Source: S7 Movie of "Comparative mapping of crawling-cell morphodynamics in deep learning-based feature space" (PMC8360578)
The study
The authors train a neural network on outlines of migrating cells (Dictyostelium, neutrophil-like HL-60, fish keratocytes) and use the resulting shape measures to compare real cells with a mathematical model of a crawling cell.

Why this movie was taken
It places a real HL-60 cell beside the simulations ranked closest to HL-60 in time-averaged shape. Left, greyscale: a live HL-60 cell, differentiated with DMSO for 3 days, on fibronectin-coated glass with uniform 1 nM fMLP; the paper's HL-60 cells express the F-actin marker Lifeact-mTurquoise2 and were imaged every 5 s. Right, top and bottom: simulations "Score-H Rank1" and "Rank2", not real cells. Colours are model variables: U (green) and V (red) form an excitable pair, with U converted to V, for local protrusions; W (blue) is a bistable polarity signal that pushes the edge outward where high. Overlapping colours mix. Scale bars 10 µm. No clock is shown, and the time per movie frame is not stated.

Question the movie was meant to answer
How do the shape and direction of movement of a crawling HL-60 cell change over time, and how do the simulated cells compare?

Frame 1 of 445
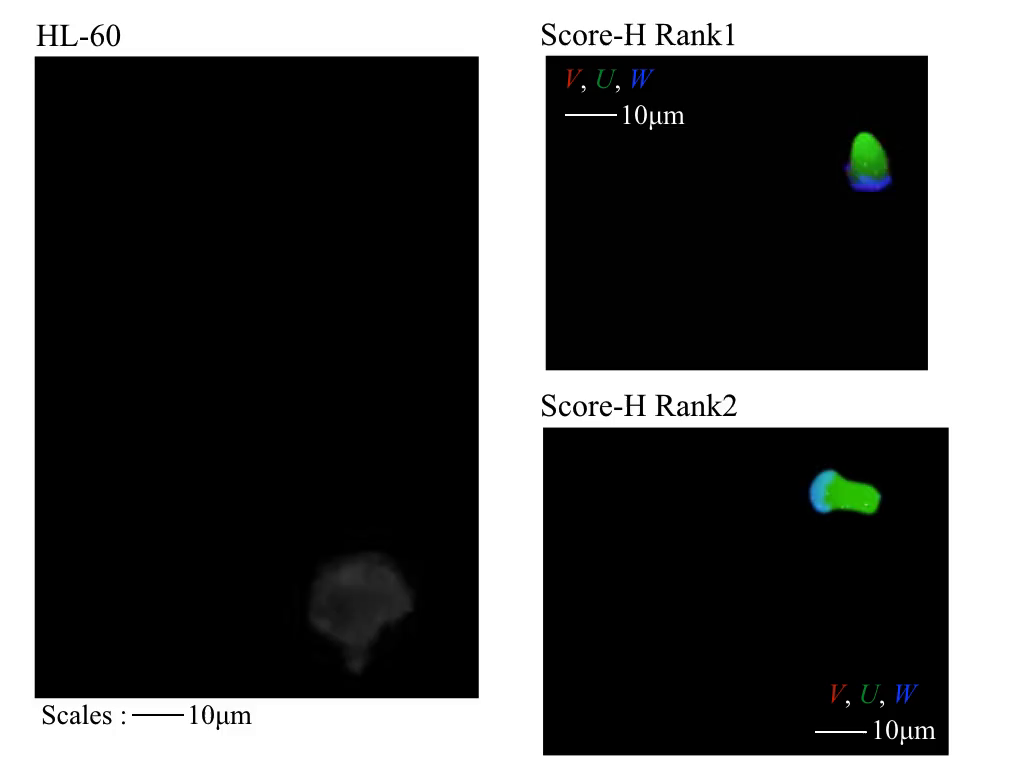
The HL-60 cell is a neutrophil-like cell that crawls by polarising. In HL-60 cells generally, Rac drives a protrusive front and Rho a contractile back, each inhibiting the other locally [PMC13279283]; RhoA and myosin II also retract the neutrophil uropod [PMC3808352]. Here fMLP is uniform, so it can stimulate movement but gives no direction; the cell must choose and hold its own front. The movie asks how stable that choice is, and whether a model coupling excitable protrusions (U, V) to a bistable polarity signal (W) reproduces the resulting shapes.

The HL-60 cell already looks polarised: a broad, rounded body about 20 µm across narrows abruptly to a short tail, probably the uropod. If so, its front is the wide margin opposite, where the signal, presumably Lifeact-labelled F-actin, is slightly stronger. One frame cannot confirm which way it moves.

Both simulated cells are polarised too, though each covers only about a third of the HL-60 cell's area. W is concentrated at one end, which should be pushed outward, and U fills most of the remainder with little V evident, so the excitable pair appears largely unfired. In Rank1, W occupies a U-poor crescent, with a tiny extra speck on one flank; in Rank2, W overlaps U in a swollen cap ahead of a narrower body.

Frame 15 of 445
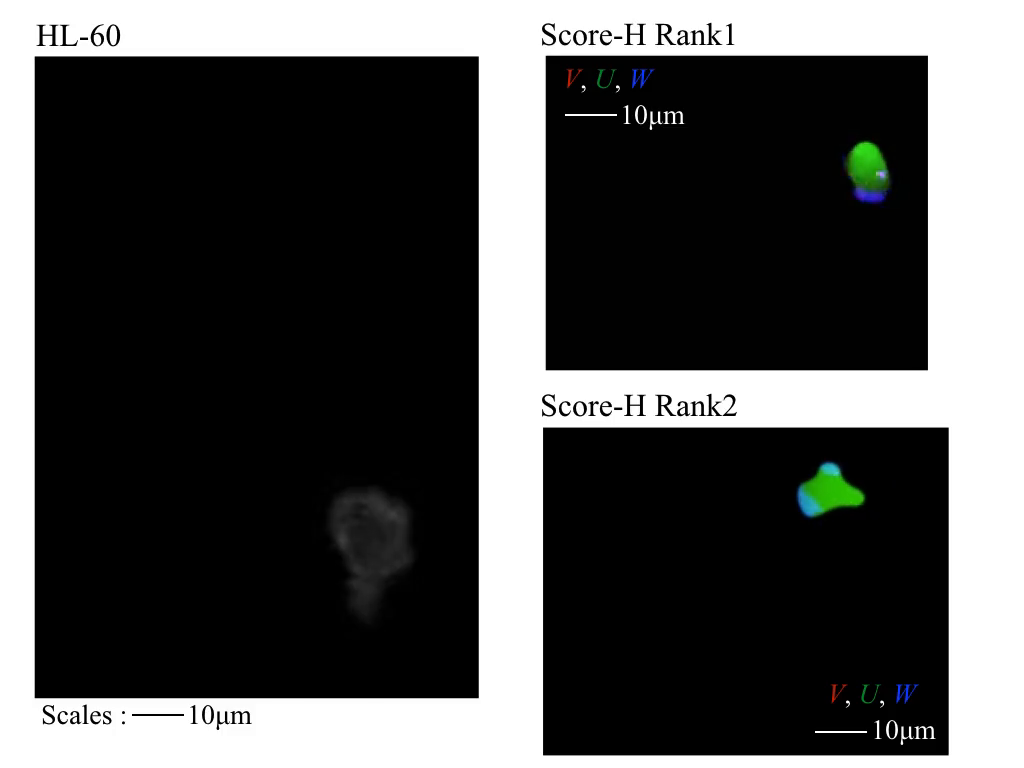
The HL-60 cell is crawling away from its tail, which confirms the front and uropod proposed earlier: its leading margin advanced about 12 µm and its tail about 10 µm, along a nearly constant heading. It held this front without a gradient, as expected if front and rear modules reinforce their own separation. The front moved at a fairly even pace, but the cell's shape was less steady: the body narrowed and rounded while the tail lengthened, then its outline became irregular. Lifeact signal is stronger around the margin than in the middle, consistent with cortical F-actin. It also flared at the tip of the tail partway through and then dimmed, so the uropod probably compacted its actin for a time before becoming broader and paler; rear myosin activity cannot be seen.

Rank2 instead split its polarity: its W cap divided into two domains, each drawing out a lobe, giving a three-pointed cell whose rear is retracting. Bistability probably lets both domains stay high for now. Rank1 kept one main W cap and crept about 2 µm toward it; a W patch on one flank grew and then faded, and a small spot rich in V as well as W and U, probably a local firing, appeared on the other.

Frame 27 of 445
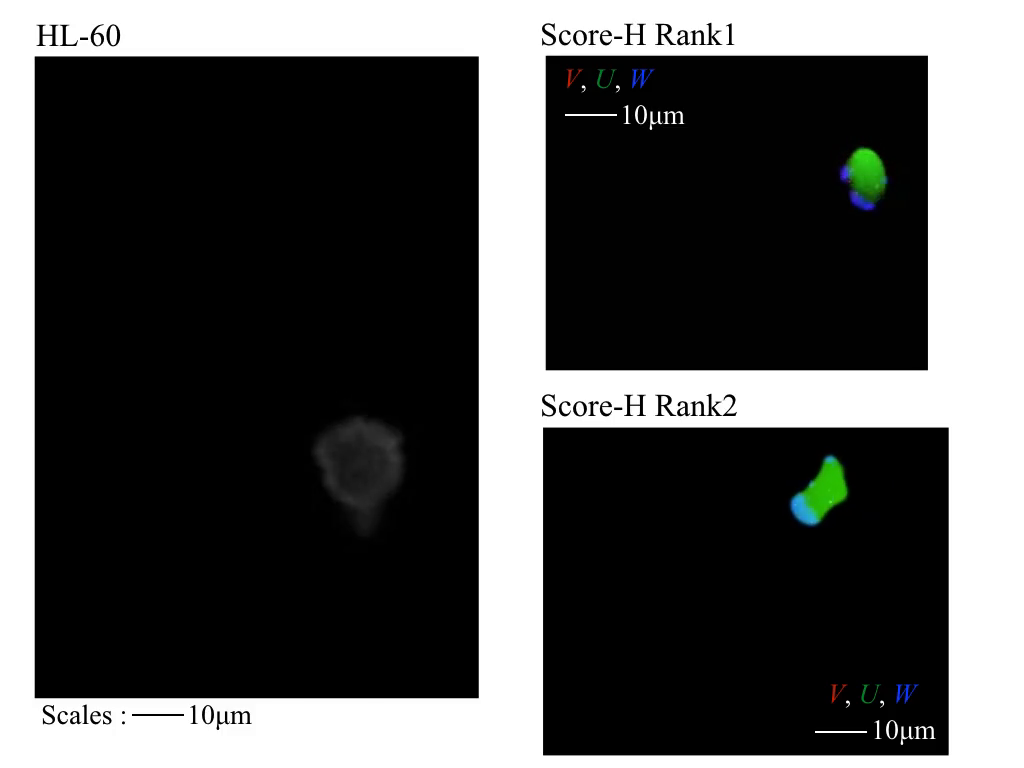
The HL-60 cell is keeping its heading while its rear catches up with its front. The leading margin advanced nearly steadily, about 14 µm in all, but the tail moved about 17 µm, with its fastest retraction at the start. The long tail therefore shortened and the body rounded up before small corners reappeared along the front and its flanks. Steady advance with bursts of rear retraction suggests that actin-driven protrusion is fairly continuous, whereas the uropod adheres, is stretched, and then releases. Myosin contraction or adhesion failure could each trigger the release, and Lifeact cannot separate them.

Rank2 is resolving its split polarity: one W domain remains a large cap while the other shrinks to a small tip, and the W-free rear lobe has been absorbed, leaving an elongated cell. Probably the domains compete for a limited supply of W. Rank1 does the reverse, regrowing a W patch on the flank where one had faded, which pushes out a small side bulge. Its excitable pair fired meanwhile: V rose briefly across both the main cap and the new flank patch, and lingered longest in the flank patch, so firing may have helped the patch establish. Mixed spots on the opposite side came and went without growing.

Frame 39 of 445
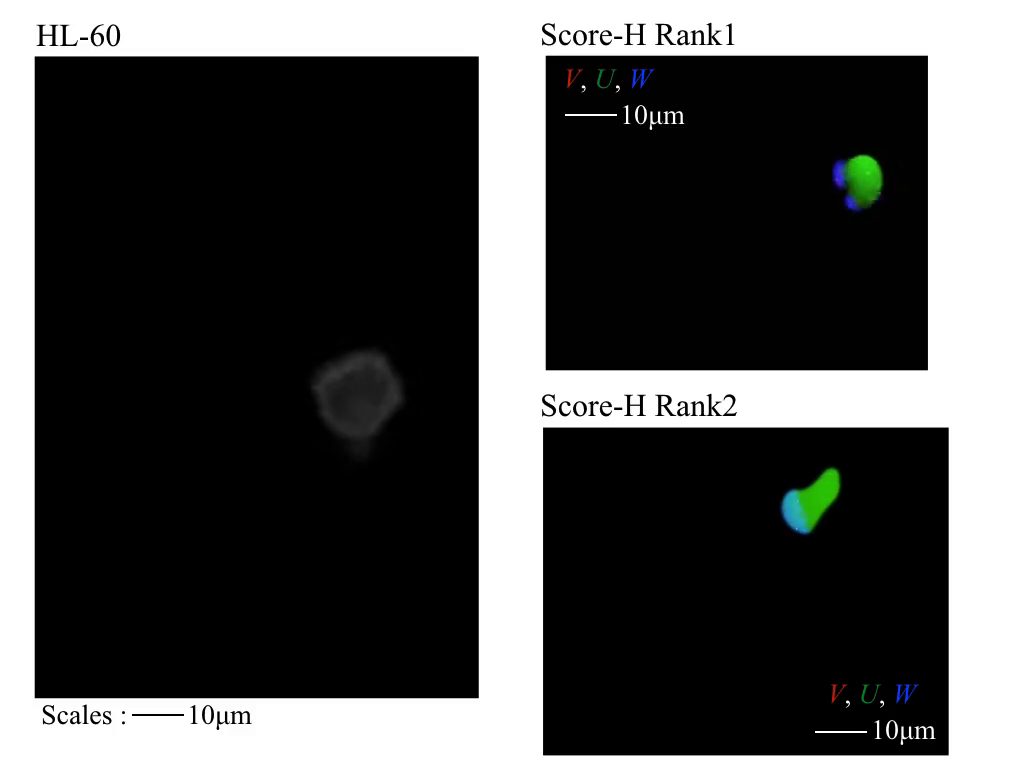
The HL-60 cell repeats the stretch-and-release cycle proposed earlier, which strengthens the view that its front runs steadily while its rear moves in steps. The leading margin advanced about 13 µm at nearly constant speed. The tail, however, slowed almost to a stop partway through and became longer and blunter, then retracted fast enough to cover about 15 µm overall. The uropod probably stuck to fibronectin and then let go through myosin contraction, adhesion failure or both. The Lifeact-rich rim continues across the back of the body at the neck, so cortical actin may help separate body from tail. The front corners sharpened again by the end, but the heading barely changed, so these local protrusions did not redirect polarity.

Rank2 has settled its competition: the minor W tip disappeared early, and one W cap now leads a tapering, retracting rear. Rank1 remains undecided, as its flank W patch grew into a full lobe while the original cap shrank, leaving two fronts separated by a notch.

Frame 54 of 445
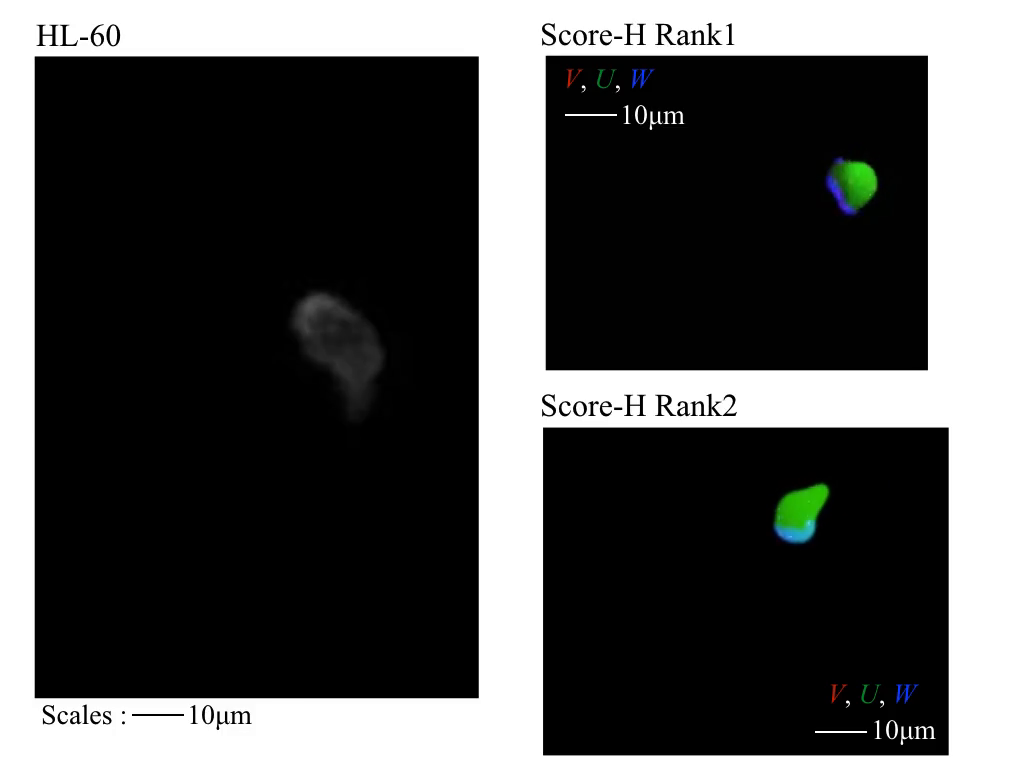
The HL-60 cell is turning. Its broad front gave way to a single lobe aimed to one side of the old heading, although uniform fMLP supplies no direction. Small corners came and went along the margin at first; then one grew into the lobe, with stronger Lifeact signal at its tip, while the rest of the front narrowed. Probably one patch of actin assembly outcompeted its neighbours, perhaps through shared actin regulators or membrane tension. So local protrusions can steer this cell, unlike in the previous interval. The front rose about 11 µm along the old axis and moved markedly sideways, whereas the tail moved about 7–8 µm and slowed late. The uropod still lies along the old heading, leaving the body elongated and bent.

Rank2 also turned: its W cap shifted around the front and the rear tip shortened. Rank1 held two W lobes until late, then they joined into one band as the notch filled, so its rival fronts merged rather than one winning.

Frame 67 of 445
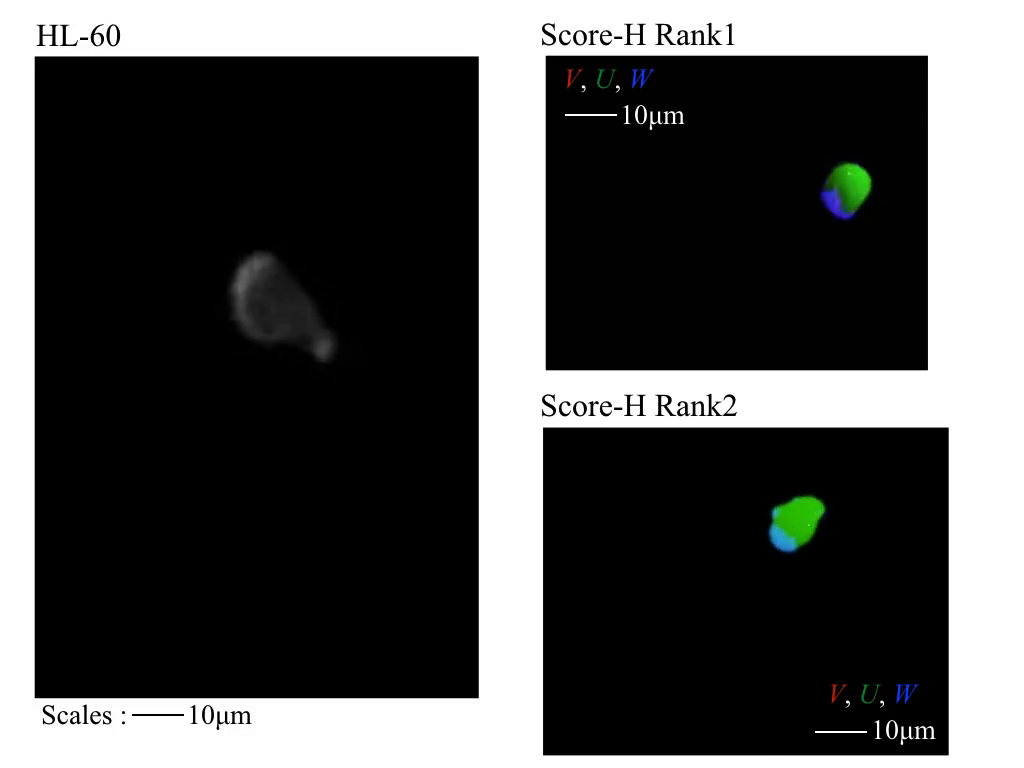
The HL-60 cell has completed its turn: the side lobe is now its whole front, and the rear has swung into line behind it. The lobe widened into a rounded front, advancing about 12 µm sideways and 8 µm along the old axis, while the opposite shoulder was drawn in. Lifeact became strongly concentrated in this front, reaching almost twice the mid-body signal, the clearest front enrichment so far, as expected if one actin-assembly zone now dominates. The uropod lagged, first swinging outward as it began to move forward, then following the new front to cover about 13 µm. Steering therefore seems to start at the front, with the rear probably reoriented by pulling and contraction. The tail shrank into a small knob whose Lifeact signal about doubled, probably as cortical actin compacted, though greater thickness could also brighten it. A corner late on the front suggests renewed local protrusion.

Rank1's merger held: a scrap of W left at one corner faded, while the band thickened into a single broad cap across the site of the filled notch. Rank2 briefly gained W spots on its flank and rear tip; the rear spot vanished and the main cap again dominates, with a small flank patch remaining.

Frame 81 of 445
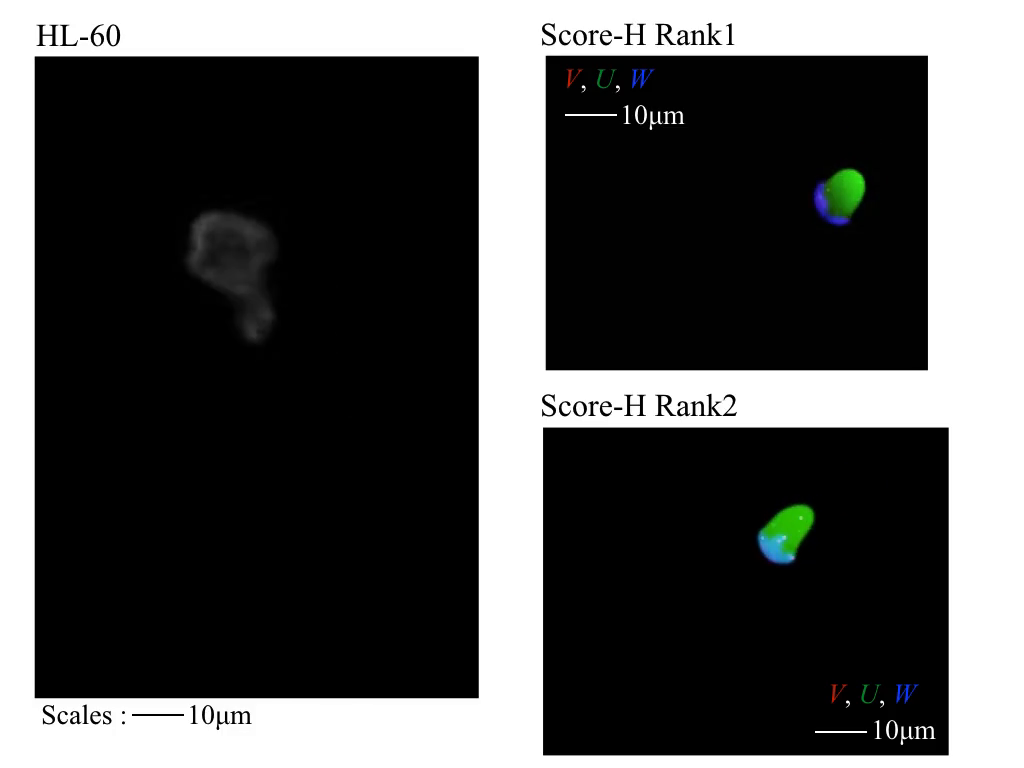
The HL-60 cell is steering back toward its original heading. At first it kept the diagonal course and stretched as the compact tail knob was drawn out. Its front then broadened, with new shoulders on both sides and a fresh advance along the old axis, while the neck narrowed. The uropod again changed course after the front: it hardly moved forward for part of the interval while swinging sideways, which brought the tail below the body. Front and tail moved about 12 and 14 µm overall. Probably actin assembly spread along the margin instead of staying in one lobe: the front's Lifeact signal fell from almost twice to about 1.2 times that of the mid-body, which itself stayed constant. The tail knob dimmed too and then partly recovered. Because the middle did not change, this looks like F-actin dispersing from both ends rather than fading of the whole cell, though a small focus shift could contribute.

Both simulations crept only 2–3 µm toward W. Rank2 lost its flank patch and passing rear spots, and its widened cap now leads a smooth, tapering rear. Rank1's W cap spread into a crescent that is now thinning in the middle, perhaps the start of another split.

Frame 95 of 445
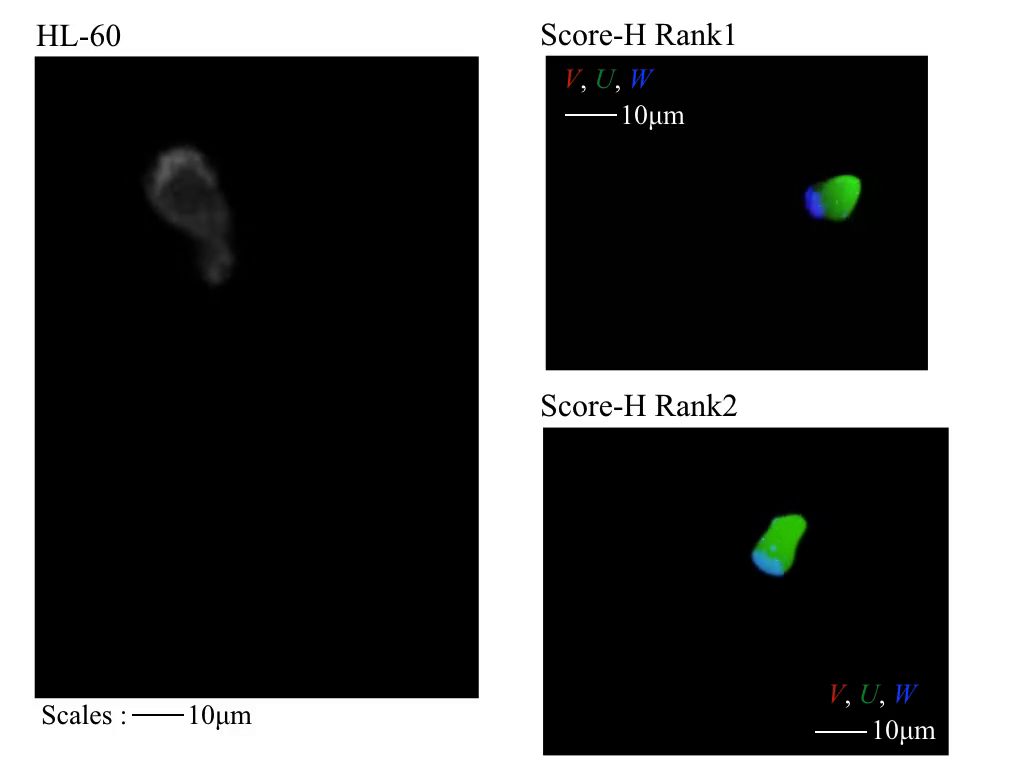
The HL-60 cell has concentrated its protrusion again, and its heading remains diagonal rather than returning fully to the original axis. The far shoulder seen last time was absorbed early, leaving a rounded front with a thick Lifeact-rich crescent. That signal then gathered in a narrower lobe on the other side, and the body became tapered. Front Lifeact rose back to about 1.7 times the mid-body signal, close to its level in the first turn, so F-actin concentrates when the front narrows and disperses when it broadens. This fits a single actin-assembly zone outcompeting the rest of the margin. The front advanced about 13 µm along the old axis and 7–8 µm sideways. The uropod covered a similar distance in uneven steps, first swinging under the body, then lagging as the front veered away. Its knob brightened midway and dimmed at the end, perhaps as cortical actin compacted and relaxed.

Rank1's thinning crescent left only one W cap: its lower arm faded and the cap now juts out alone. Rank2 kept its cap and crept 2–3 µm; brief spots of W at the rear and flank, with little V, preceded a blunter, angular rear.

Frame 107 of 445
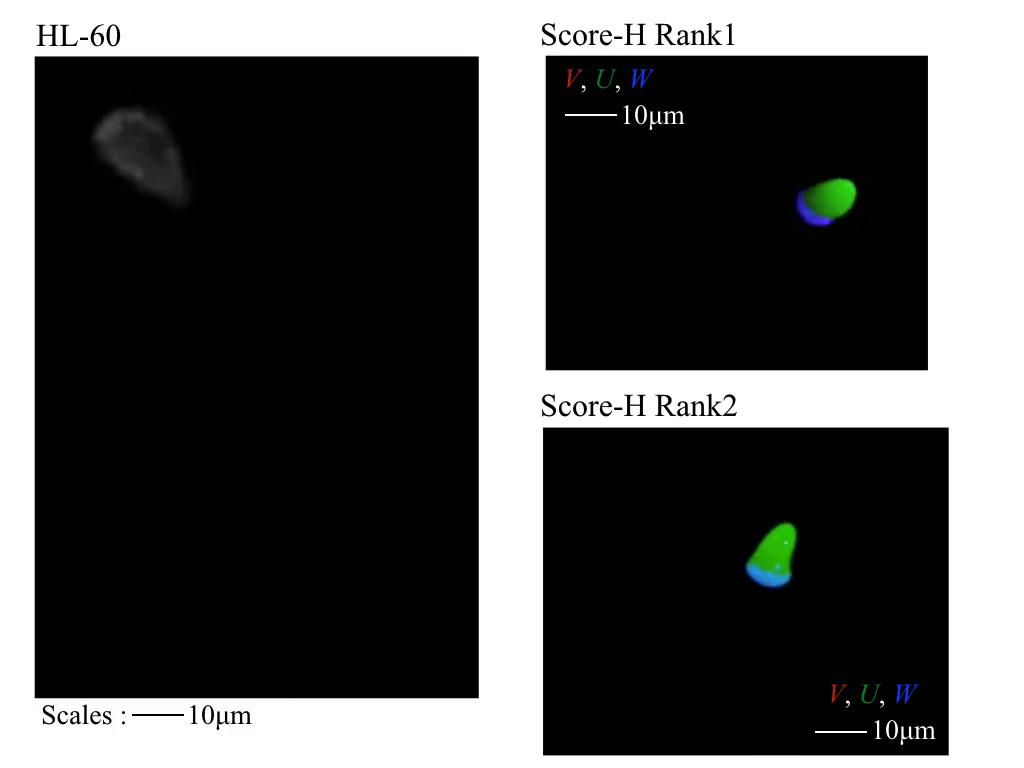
The HL-60 cell is absorbing its tail while its front veers further from the original axis. The narrow lobe rounded out, a Lifeact-rich corner formed on the side toward the turn, and the front then broadened that way, moving about 10 µm sideways and 7–8 µm along the old axis. This again suggests that a local actin-assembly zone steers the front. The uropod first moved straight along the old axis, then swung sideways after the front, covering about 16 µm. It retracted without a clear pause, so the stick-and-release cycle is not obligatory; probably adhesion was weaker or contraction more sustained. The knob dimmed and the neck merged into the body, leaving a compact teardrop about 6 µm shorter and 14% smaller in area. Lifeact spread out again as the front broadened, its front signal falling from about 1.7 to 1.3 times the mid-body level while the cell's average signal did not fall.

Rank1's W cap spread around one flank as a crescent, redirecting the front and erasing its protruding tip. Rank2's cap widened into a smooth band and crept about 2 µm, while its angular rear tapered again; brief W spots beside the cap produced no new front.

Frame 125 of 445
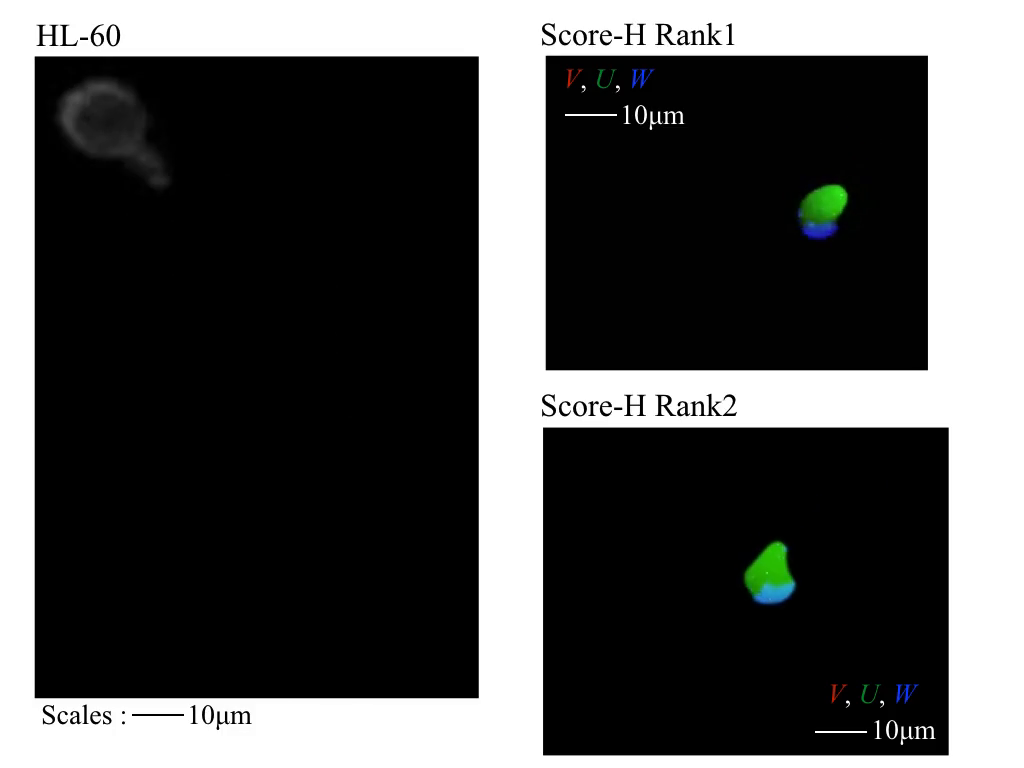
The HL-60 cell pulls its front ahead of its uropod again, so the tail absorption I described last time was only temporary. Along its diagonal heading the front advanced about 8–9 µm and the tail only 5–6 µm. The teardrop became a round body with a Lifeact-rich rim and a narrow, beaded tail, as expected if the uropod was still adhering while the front pulled away; local cortical contraction may also have pinched the neck. All of this happened in the first half. Afterwards its outline and Lifeact pattern look unchanged, too still for a live cell, so the recording has probably ended on a held frame rather than the cell having arrested.

The simulations continue. Rank1's W crescent lost its flank arm and gathered into a compact cap, turning the front, which crept 2–3 µm. Rank2's W cap withdrew from one shoulder and extended up the opposite flank, making the front asymmetric while front and rear moved 3–4 µm; W reshuffling steers both models.

